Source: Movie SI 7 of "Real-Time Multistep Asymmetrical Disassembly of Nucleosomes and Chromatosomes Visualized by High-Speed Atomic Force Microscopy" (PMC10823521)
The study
The authors put purified single nucleosomes, subnucleosomal particles and chromatosomes on bare mica in buffer at room temperature, and follow the histone core and the DNA together over time.

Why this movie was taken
It shows one chromatosome, a nucleosome with linker histone H1, for comparison with nucleosomes lacking H1. It was built in vitro from recombinant human core histones, human H1.0 and a 447 bp DNA: the 601 positioning sequence with a 200 bp arm on its flexible side and a 100 bp arm on its rigid side. There is no fluorescent marker: colour is height (bar in nm, 2 and 4 marked; blue low, red high). In the first frame the tall round body is the histone core with wrapped DNA, the thin strands are DNA arms, and the authors attribute a smaller density at the DNA entry–exit site to H1. Arms can lift off the mica and go unseen. Imaging was at 1 or 2 frames per second (which one is not stated for this movie). No clock or scale bar.

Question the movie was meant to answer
How do the core, H1 and DNA arms of a chromatosome behave over time?

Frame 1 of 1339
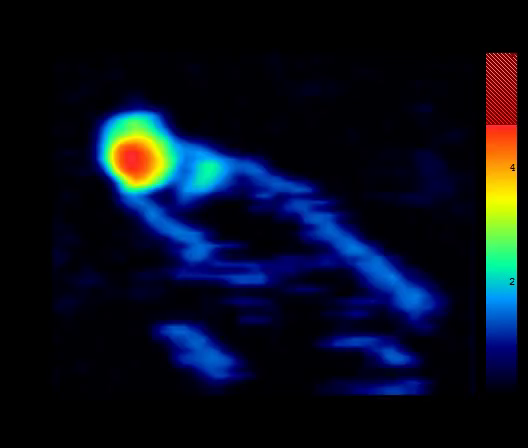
The system is one chromatosome: eight core histones wrapped by about 147 bp of DNA, with linker histone H1 near where the DNA enters and leaves. Structural work on other chromatosomes places H1's globular domain at the dyad, touching linker DNA, while its disordered, positively charged C-terminal tail screens the DNA's charge and draws the linkers together. Thermal motion can still peel DNA from the core's edges, and the experiment asks how core, H1 and arms move relative to one another over time.

Here the core is intact and wrapped, rising above 4 nm with a lower shoulder on one side, perhaps because the particle is tilted or its wrap is uneven. The density attributed to H1, a little over 2 nm high, sits beside the core and is continuous with one DNA arm. The second arm leaves from another part of the core's edge, so the arms are not gathered into a closed stem; H1 may be holding mainly one of them.

Both arms are about 1–1.5 nm high and break into streaks and separate pieces away from the core. Those stretches are probably moving during the scan or lifting off the mica, rather than cut. With such gaps, I can't tell the 200 bp arm from the 100 bp arm.

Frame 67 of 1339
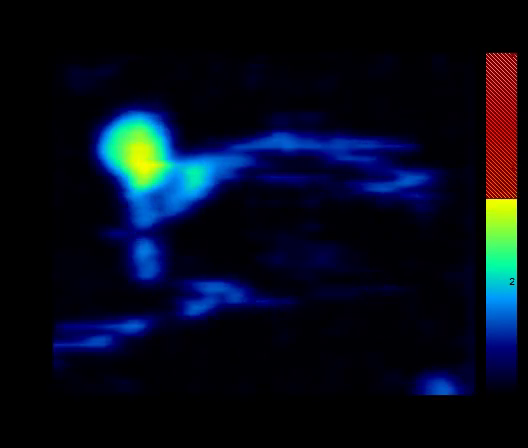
The core has become lower while the H1-attributed density has stayed beside it. Early in the interval the core's peak dropped from about 4.7 to 3.7 nm between one scan and the next, and it has since stayed mostly between 3.5 and 3.8 nm. H1 (a little over 2 nm) and the arms kept their heights, so a general height error is unlikely. The core may have settled or tilted on the mica, shed some wrapped DNA, or lost histones such as an H2A–H2B dimer. Height alone can't separate these, though so sudden a step fits one discrete event better than gradual loss. Shortly before the end, the core showed two lobes, at about 3.1 and 2.8 nm, for a single scan and then regained one peak, so the lowered core can open and close again.

The arm away from H1 bent and swung repeatedly, whereas the H1-side arm mostly held its course, with brief kinks and breaks, until late, then swung outward and became streaky. Its base remained joined to H1, like a flexible strand hinged there. H1 density now also merges with the other arm's base, so H1 may contact both linkers at times, not mainly one as I suggested. Lower, mobile DNA between them could look the same.

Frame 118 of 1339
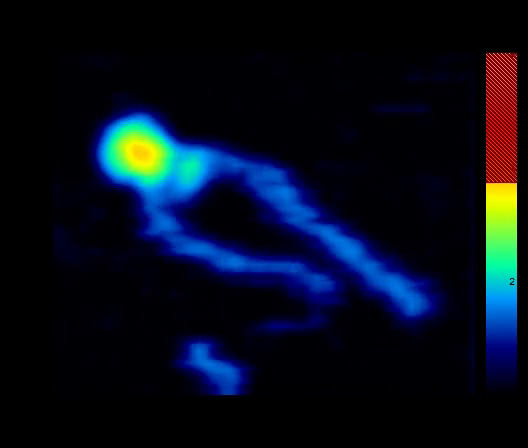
The two DNA arms have swung to the same side of the chromatosome, while core and H1 hold their arrangement. The H1-side arm was first mobile enough to appear as doubled streaks, then hinged near H1 into a diagonal course, briefly kinked and straightened. The other arm lay as one continuous strand reaching the edge of the imaged area. Its near half then bowed toward its neighbour while a farther piece stayed near its old place, probably held to the mica with the DNA between them moving or lifted.

The H1-side arm ends in view and traces a visible path about a quarter longer than its partner's. The partner may continue out of view, however, so I still can't say which is the 200 bp arm.

H1 density still merges with both arm bases, but an open gap separates the arms beyond it. H1's charged tail may help them approach, though thermal swinging would suffice. The core peak fluctuates around 3.5–4.0 nm without further decline, arguing against progressive disassembly.

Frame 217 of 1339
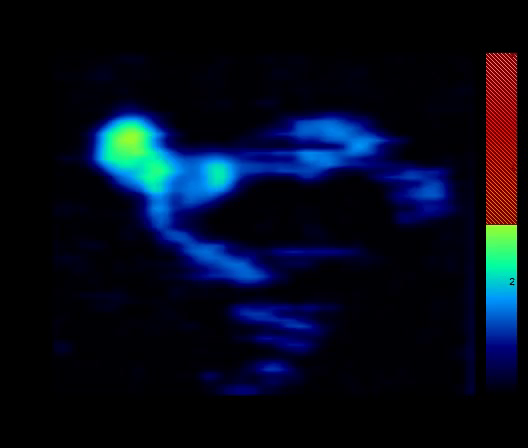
The chromatosome's core is changing shape, and the H1-attributed density has moved outward from it. The core first elongated toward the arm bases, then became notched and now has two lobes, a main one near 3.0 nm and a smaller one near 2.5 nm. Its peak stayed around 3.5–3.9 nm until a late drop. H1 is still just over 2 nm high, so a general height error is unlikely. This weakens my earlier case against progressive disassembly.

A lower bridge, probably DNA, joins H1 to the core, and H1 remains at the base of its arm. Probably DNA has peeled from the core's edge and carried H1 with it. The smaller lobe could be a shifting H2A–H2B dimer, part of an opening octamer or remaining wrapped DNA. A tilt could also contribute, and one frame can't show whether the split lasts.

The H1-side arm kinked, kept a mostly diagonal course and briefly approached its partner's streaky outer portion. It then swung away and became streaky, so the arms' closeness was not a stable stem.

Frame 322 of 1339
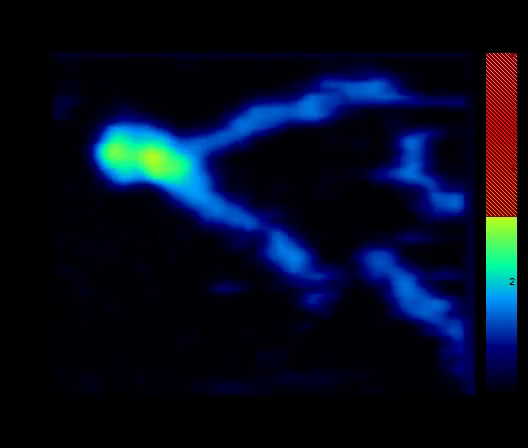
The chromatosome has rearranged abruptly after about 20 scans in its opened state. The core's two lobes persisted and its peak stayed near 2.75–3.2 nm, so the split I saw was not momentary. The inner lobe, beside the arm bases, was usually the taller one. A partly opened octamer fits, as does a shifted H2A–H2B dimer with unwrapped DNA, but height cannot identify the histones.

For most of this time the H1-attributed density stayed a little over 2 nm high, outside the core on its own arm and joined by a low bridge, probably peeled DNA. Its contact with the other arm's base thinned into an open gap, favouring hold on mainly one linker. Both arms at times lay flat with their tips in view, and the H1-side arm was then about one and a half times as long, so it is probably the 200 bp arm.

That separate density vanished between two scans near the end, while its arm kept the same arch. The core has turned, its inner lobe has a new shoulder, and both arms leave from one junction there. H1 may have been drawn back against the core as DNA rewrapped or shifted, but it could also have dissociated. The shoulder favours return without proving it. A DNA stretch has also appeared beyond the arms' tips with no visible link to either.

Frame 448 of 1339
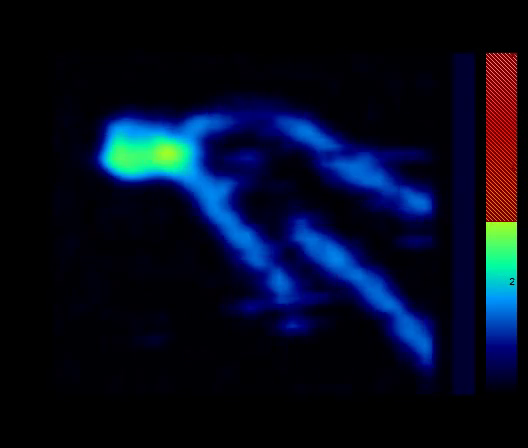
The chromatosome stays in its opened, two-lobed state, but its entry–exit junction keeps rearranging. About a third of the way through, a third density around 2.4 nm high stood at the base of the long arm for one scan, then merged back. The long arm is the one that carried the H1 density, so this favours H1 having stayed bound, against my alternative of dissociation, though crossing DNA or a displaced histone dimer could look similar. In the next scan the core's lobes drew apart, then closed up again, while its peak fluctuated around 2.8–3.2 nm, so the core is flexing without clear further histone loss.

The short arm swung away from its diagonal course, became broken and streaky, then returned, consistent with thermal motion about a hinge at the junction. The long arm dropped back into an arch within a scan and mostly kept it; it now runs nearly parallel to its partner, but they do not zip into a stem.

A separate DNA stretch stayed down throughout and now ends near the short arm's tip. It could be the far part of an arm with the DNA between lifted, or another DNA.

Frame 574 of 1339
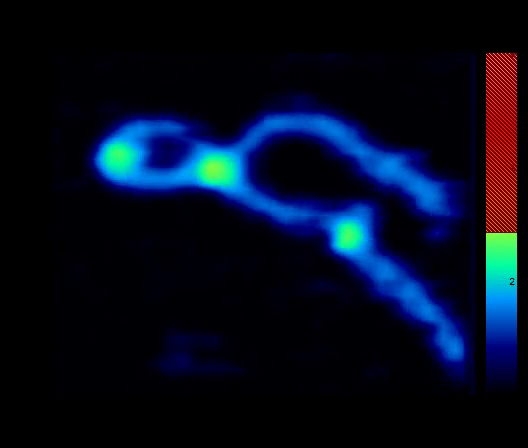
The chromatosome's core has opened much further, its two lobes now joined by DNA around an open gap. The lobes stayed close until the middle of the interval, parted partly, closed up, then separated widely, about twice as far apart as before. The outer lobe is about 2.5 nm high and the inner one about 2.8 nm. Probably histones remain in the outer lobe on largely unwrapped DNA, while the inner one sits where both arms and both connecting strands meet. It could be histones, H1 clamping the DNA entry–exit crossing, or both. Before this, a low density (about 2.1 nm) showed beside the inner lobe at the short arm's base for one scan.

The short arm then swung toward its partner. A swelling formed on it, clear of the separate DNA stretch, and grew to about 2 nm; a density about 2.5 nm high has since stayed where arm and stretch meet. Folded DNA, two crossed duplexes, or H1 or a released H2A–H2B dimer on the arm could each do this.

Arm and stretch now mostly form one kinked path running out of view, though they parted near the kink in one scan. They may be a single strand, so my short-arm assignment is less secure.

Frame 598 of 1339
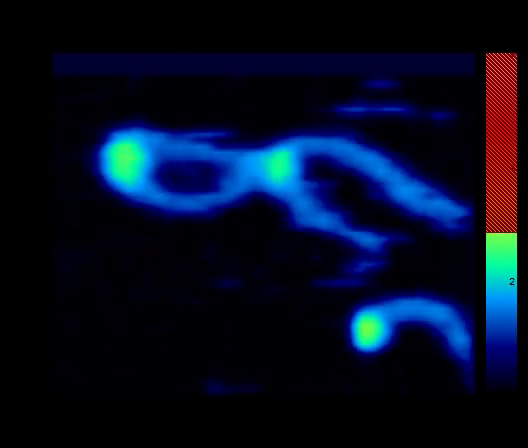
The chromatosome has slackened further: its inner junction moved away from the outer lobe, so the DNA loop between them lengthened. On the way, the inner density resolved for one scan into two smaller spots, each about 2 nm high, on separate strands with a gap between the arm bases. It then reformed as one, farther out and lower (about 2.4 nm, from 2.8). A compact histone body would be unlikely to split and rejoin like this. I now favour a DNA crossing loosely clamped by H1 or another histone, with the remaining core histones mainly in the outer lobe (about 2.7 nm). Two small proteins meeting again could look the same.

The kink density first moved outward with the bending short arm. The DNA between arm and density then broke into streaks, leaving the density at the end of the separate stretch. It stayed about 2.3–2.8 nm high with only one strand visible, weakening my crossed-duplex explanation and favouring bound protein, perhaps H1 or an H2A–H2B dimer; folded DNA remains possible. Faint streaks persist in the gap, so mobile or lifted DNA may still connect them, or a protein bridge may have let go.

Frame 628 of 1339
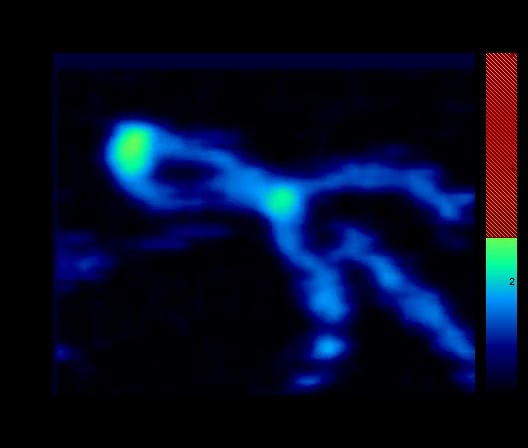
The kink density on the separate DNA stretch has come undone, while the opened core changed little. The density first lengthened and recompacted, then spread into a hooked strand about as wide and high as DNA, with only a low knob (about 2 nm) at its end. It partly regathered, then disappeared, and the stretch now runs straight to beside the short arm. Bound protein alone, which I favoured, fits this poorly. More likely it was DNA folded back on itself, perhaps held by H1 or an H2A–H2B dimer that loosened or left.

The short arm has swung toward the place the density occupied. Its thickened tip and a detached spot, both a little under 2 nm, could be folded DNA or leftover protein. A faint link to the stretch shows contact, not continuity.

The outer lobe (about 2.5–2.7 nm) and junction (about 2.2–2.4 nm) kept their separation, so the core did not keep slackening. Their connecting strands have drawn together near the junction, which still acts as a clamp or crossing while the long arm swings, breaks up and returns.

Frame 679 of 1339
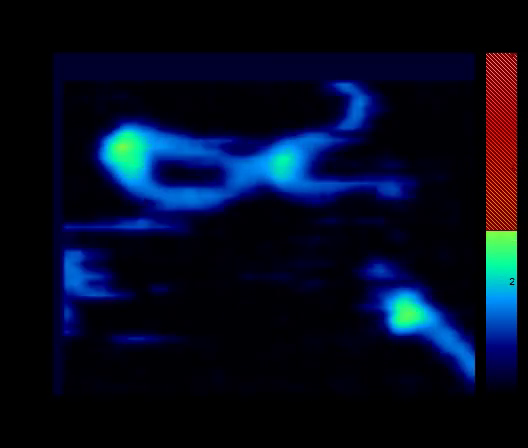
A small particle, probably protein, appears to have passed from the short arm to the separate DNA stretch. A compact density formed at the arm's tip, faded for a scan, returned at about 2.4 nm, then stood off the DNA as a round body. A smaller spot next lay between arm and stretch, and finally a density grew at the stretch's end, reaching about 2.6 nm as the stretch withdrew. That isolated round body weakens my folded-DNA explanation for the earlier kink density and favours a released H2A–H2B dimer or H1, whose positive charge would let it bind DNA or mica. I can't prove it is one particle throughout, and DNA may be folded around it at the end.

With the stretch now apart, the short arm swung freely up toward its partner, while the long arm broke up and bent away the other way. The outer lobe (about 2.7 nm) and junction (about 2.2–2.4 nm) persist, with the two loop strands now drawn together just before the junction, so a DNA crossing or clamp still holds the opened chromatosome.

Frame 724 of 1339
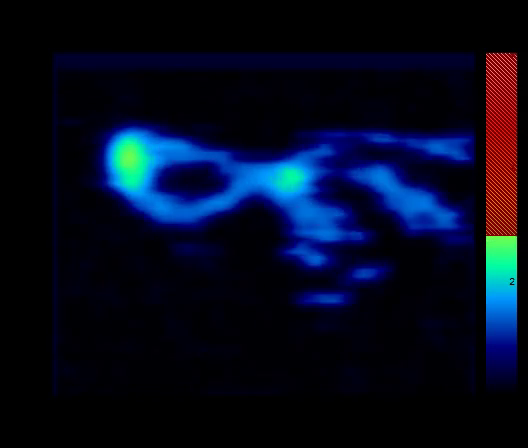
The opened core has held together while the DNA beyond its clamp kept moving. The outer lobe (about 2.6 nm) and the junction (about 2.2–2.4 nm) stay joined by a DNA loop whose strands merge into a short neck, with no visible rewrapping. The loop only changed shape, so the remaining histones and the DNA crossing, perhaps clamped by H1, appear stable.

The long arm bent back to run nearly parallel to the short arm, then parted from it without zipping. It now appears as two separate pieces, probably one arm caught in different positions during a scan. The short arm straightened, shortened from view and broke into streaks.

For one scan a small spot, about 1.9 nm high, lay between the short arm's tip and the separate stretch, with no density on the stretch's end. A density about 2.1 nm high then showed on the stretch again, elongated and drifted out of view, so the apparent transfer was not a settled one. The stretch has now gone too. Other DNA appeared briefly on the core's side and beneath the arms. With such mobile pieces, and the arms at times ending in view apart from the stretch, independent DNA now seems the likeliest explanation for it.

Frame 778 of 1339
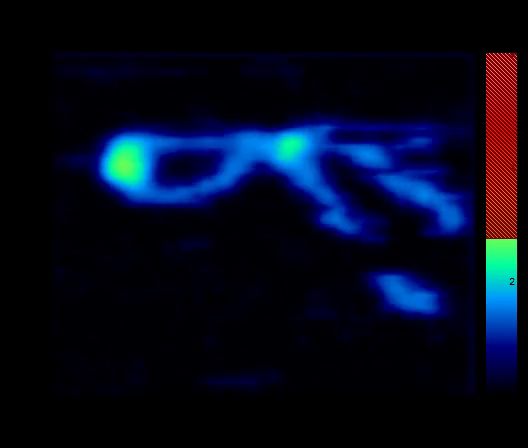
The opened chromatosome remains in the same state: its outer lobe (about 2.5–2.8 nm) and junction (about 2.3 nm) stay joined by the DNA loop and short neck, with no sustained rewrapping or lengthening. The distance between them only fluctuates, and one loop strand became streaky and then firm again. The remaining histones and the DNA crossing, perhaps held by H1, therefore seem stable while the DNA between them flexes.

The arms moved more. The long arm first blurred into a broad patch beside the junction, probably from rapid motion, then settled as one continuous arch running nearly parallel to its partner before breaking up again. Seeing it whole supports my reading that its pieces were one mobile arm. Even when both arms lay flat they stayed apart, so the junction clamps DNA locally without forming a stem.

The short arm recovered a longer, nearly straight course, then kinked and shortened from view. A DNA-height piece now lies beyond its tip; it could be independent DNA or an arm segment whose connection is lifted.

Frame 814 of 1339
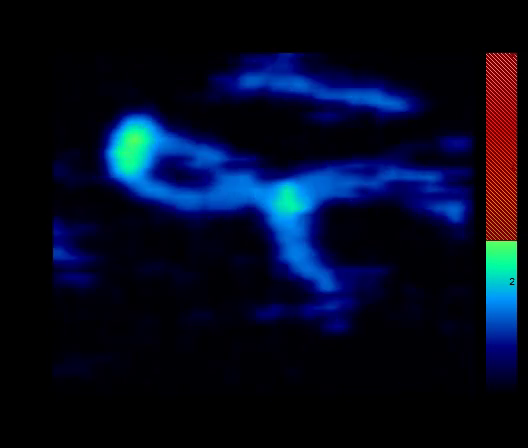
The opened chromatosome has swung as a unit on the mica, without rewrapping or coming apart. Between the last two scans the junction moved sideways while the outer lobe shifted slightly the opposite way, so this is rotation rather than scan drift. Their separation barely changed, and their heights stayed near 2.7 and 2.2 nm apart from brief dips at the junction. The junction probably lost its hold on the mica and landed elsewhere, with its DNA crossing, perhaps clamped by H1, intact.

The loop's opening has narrowed as its strands run together over a longer neck. One strand is now streaky near the neck, so this may be flexing rather than lasting closure.

The arms first drew nearly parallel, then separated and now splay widely. That argues against a stable H1-held stem, although H1 could still hold their bases. The piece beyond the short arm briefly aligned with it, then disappeared. A long DNA stretch now lies across from the loop with no visible connection, favouring independent DNA nearby.

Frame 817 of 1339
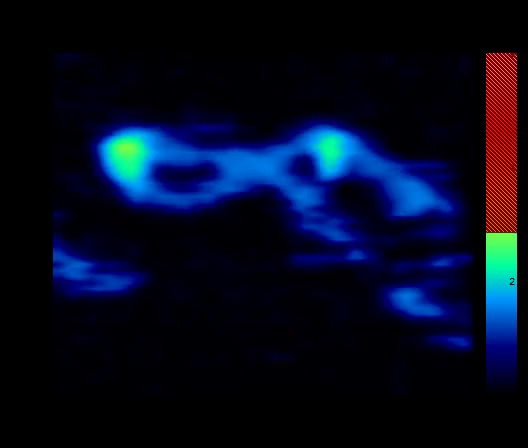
The chromatosome's junction has come apart between one scan and the next (0.5–1 s at the stated imaging rates): its tall density now sits on one arm, beyond the point where the arms separate. The density is still about 2.3 nm high but lies roughly a quarter farther from the outer lobe (about 2.8 nm). The fork stays near its old distance and is only DNA-high, with a small gap between it and the density.

A simple DNA crossing should stay where both strands meet, so this weakens that part of my junction model. It favours protein, perhaps H1 or a displaced histone dimer, that let go of one duplex and stayed with the other, the long arm. That is the arm on which the H1-attributed density first sat, which suits H1 but does not prove it, because I lost track of that density in between. Faint height below the gap could mean it still reaches toward the other arm, now streaky and mobile.

The loop strands are both firm around an open gap but still merge in the neck, so that contact doesn't need the density directly on it. The DNA stretch across from the loop has gone, again fitting independent DNA.

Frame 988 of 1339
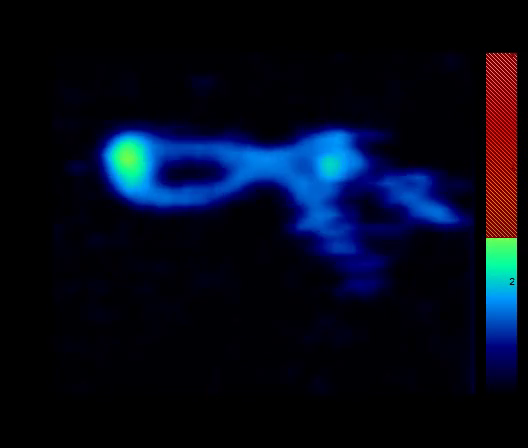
The junction's release lasted a single scan: in the next one (0.5–1 s later) the tall density was back where both strands meet. It then stayed at the fork, at about 2.0–2.4 nm, for roughly 30 scans (15–30 s), and moved out again over the last few. Now it lies just beyond the fork, about 2.0 nm high and about as far from the outer lobe as after the first release. Lower material joins it to the long arm and nearly to its partner, so it may be bridging them. Repeated shuttling supports a protein, perhaps H1 or a displaced histone dimer, that loosens one DNA contact while keeping another; a shifting DNA crossing is less likely but possible, especially for an excursion seen in only one scan.

The outer lobe stays near 2.7 nm and the loop neither rewraps nor lengthens, so the remaining histones look stable. The strands again merge in a DNA-high neck without the density on it. The arms splayed and converged repeatedly without zipping, and the long arm is now interrupted beyond the density, probably by motion or lifting. Other DNA came and went on both sides of the loop.

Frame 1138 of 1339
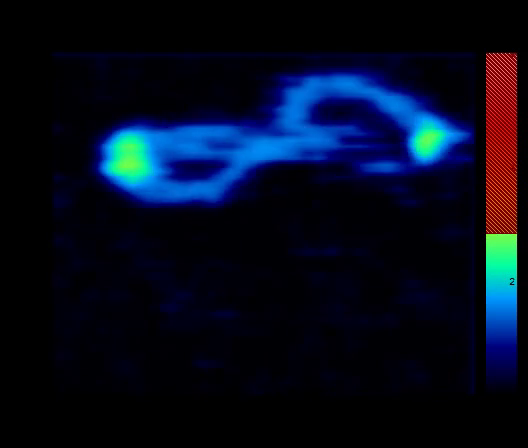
The chromatosome's junction density has let go of the short arm again and travelled far out along the long arm, leaving the opened core behind. It first moved back and forth near the fork, sinking to little more than DNA height for one scan, then took hold of both arms, growing from about 2.2 to 2.6 nm as they drew together. It then separated with the long arm, leaving an open gap to the other strand. It moved outward in steps and is now about 2.7 nm high, nearly matching the outer lobe (about 2.8 nm).

As the visible DNA between neck and particle lengthened, about twofold at release and further since, the DNA beyond the particle shortened. The loop hasn't visibly shrunk to supply it. The particle has therefore probably slid or hopped along the arm toward its free end, rather than being carried on a fixed site. This strongly favours protein over a DNA crossing. H1 or a displaced histone dimer, perhaps with bent DNA, could fit, but height can't identify it.

The neck persists with the density this far away, so my view of the density as the clamp holding the loop closed looks wrong. DNA crossing or adhesion to mica may suffice. The short arm and one loop strand are now streaky, probably moving.

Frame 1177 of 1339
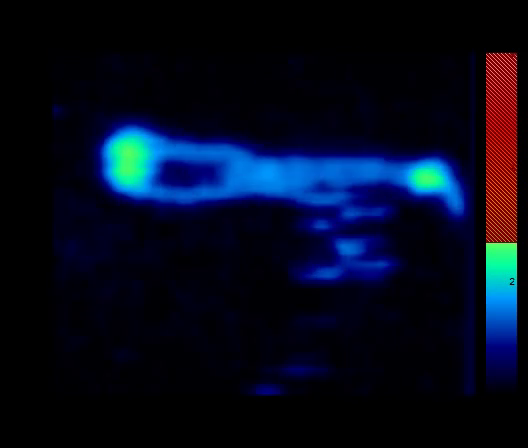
The displaced particle has stayed bound far out on the long arm for this interval (eight scans, about 4–8 s), so its outward move was not a momentary hop. It swings with the arm but ends about as far from the outer lobe as before, at roughly 2.4–2.9 nm high. A short DNA tail repeatedly leaves it at a sharp angle, suggesting that the protein, perhaps H1 or a displaced histone dimer, bends the duplex or has DNA partly wrapped around it. The visible tail may be the arm's end, or the rest may be lifted.

The arm's arch has straightened into a visible path about a quarter shorter. That slack could have been taken into the neck or gathered at the particle, or the particle may have slid back slightly.

The short arm firmed into a curve, nearly met the tail without a lasting bridge, then broke into streaks as it swung away, probably loosened from the mica. The outer lobe (about 2.7 nm), loop and neck persist, so the opened core remains stable without the particle at its junction.

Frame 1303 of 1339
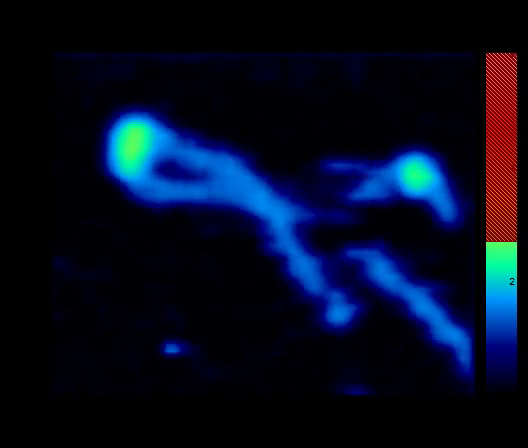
The displaced particle has stayed on the long arm for another 25 scans (about 13–25 s), in nearly the same place and about 2.4–2.6 nm high, while the DNA leading to it repeatedly loosened and settled. That DNA broke into streaks, firmed into one continuous strand reaching the neck, and is now interrupted again, leaving short streaky ends beside the particle. Because the link re-formed earlier, the gap is probably lifted or swinging DNA rather than a cut. The particle's steadiness suggests that it also pins the arm to the mica, as a positively charged H1 or histone dimer could. Its sharply angled tail persists, supporting bent or partly wrapped DNA.

The short arm alternated between streaks and a firm diagonal strand, now ending in a DNA-high knob. A separate DNA stretch reappeared, moved off and returned beside it without a clear join, again fitting independent DNA.

The outer lobe (about 2.5–2.9 nm) and neck persist. The loop's opening has narrowed, but it has varied like this before, so I don't read it as rewrapping.

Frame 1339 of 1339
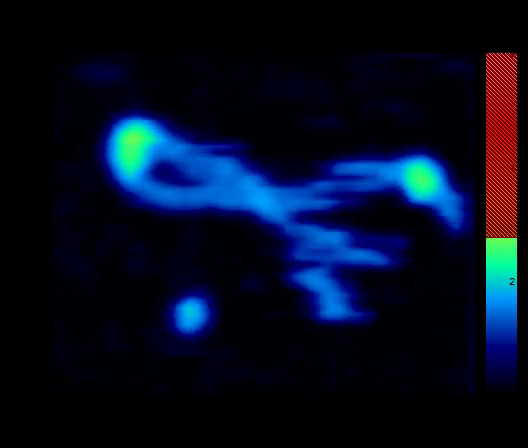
The opened chromatosome ends the movie in its long-lived partly disassembled state, with no sign of rewrapping. The outer lobe (about 2.5–2.8 nm) still holds the DNA loop and neck, and the displaced particle (about 2.5 nm) keeps its place and angled tail on the long arm. The DNA between neck and particle firmed into a nearly continuous strand more than once before streaking again, confirming that the earlier gap was moving or lifted DNA, not a cut.

The separate stretch came beside the short arm, and a density a little over 2 nm high formed for one scan where its end nearly touched the arm. The stretch then withdrew and disappeared, leaving no lasting bridge; this could be brief protein-mediated contact or folded DNA. The short arm then broke into streaks, probably swinging freely.

A compact body about 2 nm high has lain apart on the mica for the last two scans. It could be a free histone dimer, H1 or folded DNA, but I can't trace it to this chromatosome.

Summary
A chromatosome holds DNA by wrapping it around eight histones, while H1 contacts DNA near the entry–exit site. Here it opened in steps and never visibly regained its starting form. The file shows each scan five times, so its 1339 frames hold about 269 scans (about 2.2–4.5 min at 2 or 1 scans/s). The core dropped from about 4.7 to 3.7 nm between two scans before frame 67 (within 7–14 s) and was two-lobed by frame 217 (22–44 s), as the H1-attributed density moved outward on the longer arm. That density merged back just before frame 322 (about 0.5–1 min). By frame 574 (1–2 min) the lobes had separated around a DNA loop, probably leaving histones mainly in the outer lobe. This opened state then lasted to the end. The junction density left the fork for one scan at frame 817 (1.4–2.7 min), left again before frame 988, and had moved far along the long arm by frame 1138 (2–4 min). The arms swung, lifted and settled throughout, probably by thermal motion, without forming a lasting stem.

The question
The movie answers partly. The core does not stay intact: it lowers, splits and opens into a loop (frames 1, 217, 448, 574), then keeps a stable outer lobe (679–1339). The arms hinge and swing independently; they approach but never zip together. The H1-attributed density starts at the long arm's base (1), moves outward and merges back (217–322), after which I can't follow H1 with certainty. The particle that later shuttles (817, 988, 1138) goes with the same arm, which suits H1, but a displaced histone dimer fits too. Two of the paper's nucleosome movies, whose descriptions name no H1, also show a remaining lobe on a DNA loop with merged strands, one with a junction density of about 2 nm. The opened loop is therefore not peculiar to chromatosomes. Height cannot identify proteins or count histones, mica may affect the opening, and one particle cannot show what H1 changes.

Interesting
1. A DNA-bound particle releases the short arm, returns, then relocates along the long arm (817–1177). DNA lengthens behind it as the tail ahead shortens, as expected for sliding or hopping. It could be H1 or an H2A–H2B dimer. I am fairly sure it is protein, unsure which. Single-molecule fluorescence with differently labelled H1 and H2B, combined with AFM, would test this.

2. The loop's neck survives with that particle far away (1138–1339), so the particle there isn't needed to keep it closed. A DNA crossing held by mica adhesion may suffice, and similar necks in the nucleosome movies suggest that H1 isn't required. I am confident of the persistence, unsure of the cause. Varying salt or surface charge would help.

3. A compact body seemingly passes from the short arm to a separate DNA stretch (628–679), perhaps histone transfer between duplexes. I am not sure: a spot lies off the stretch again in the next scan, tracking was incomplete and folded DNA is possible. Faster imaging, or labelled histones with distinguishable acceptor DNA, could test it.

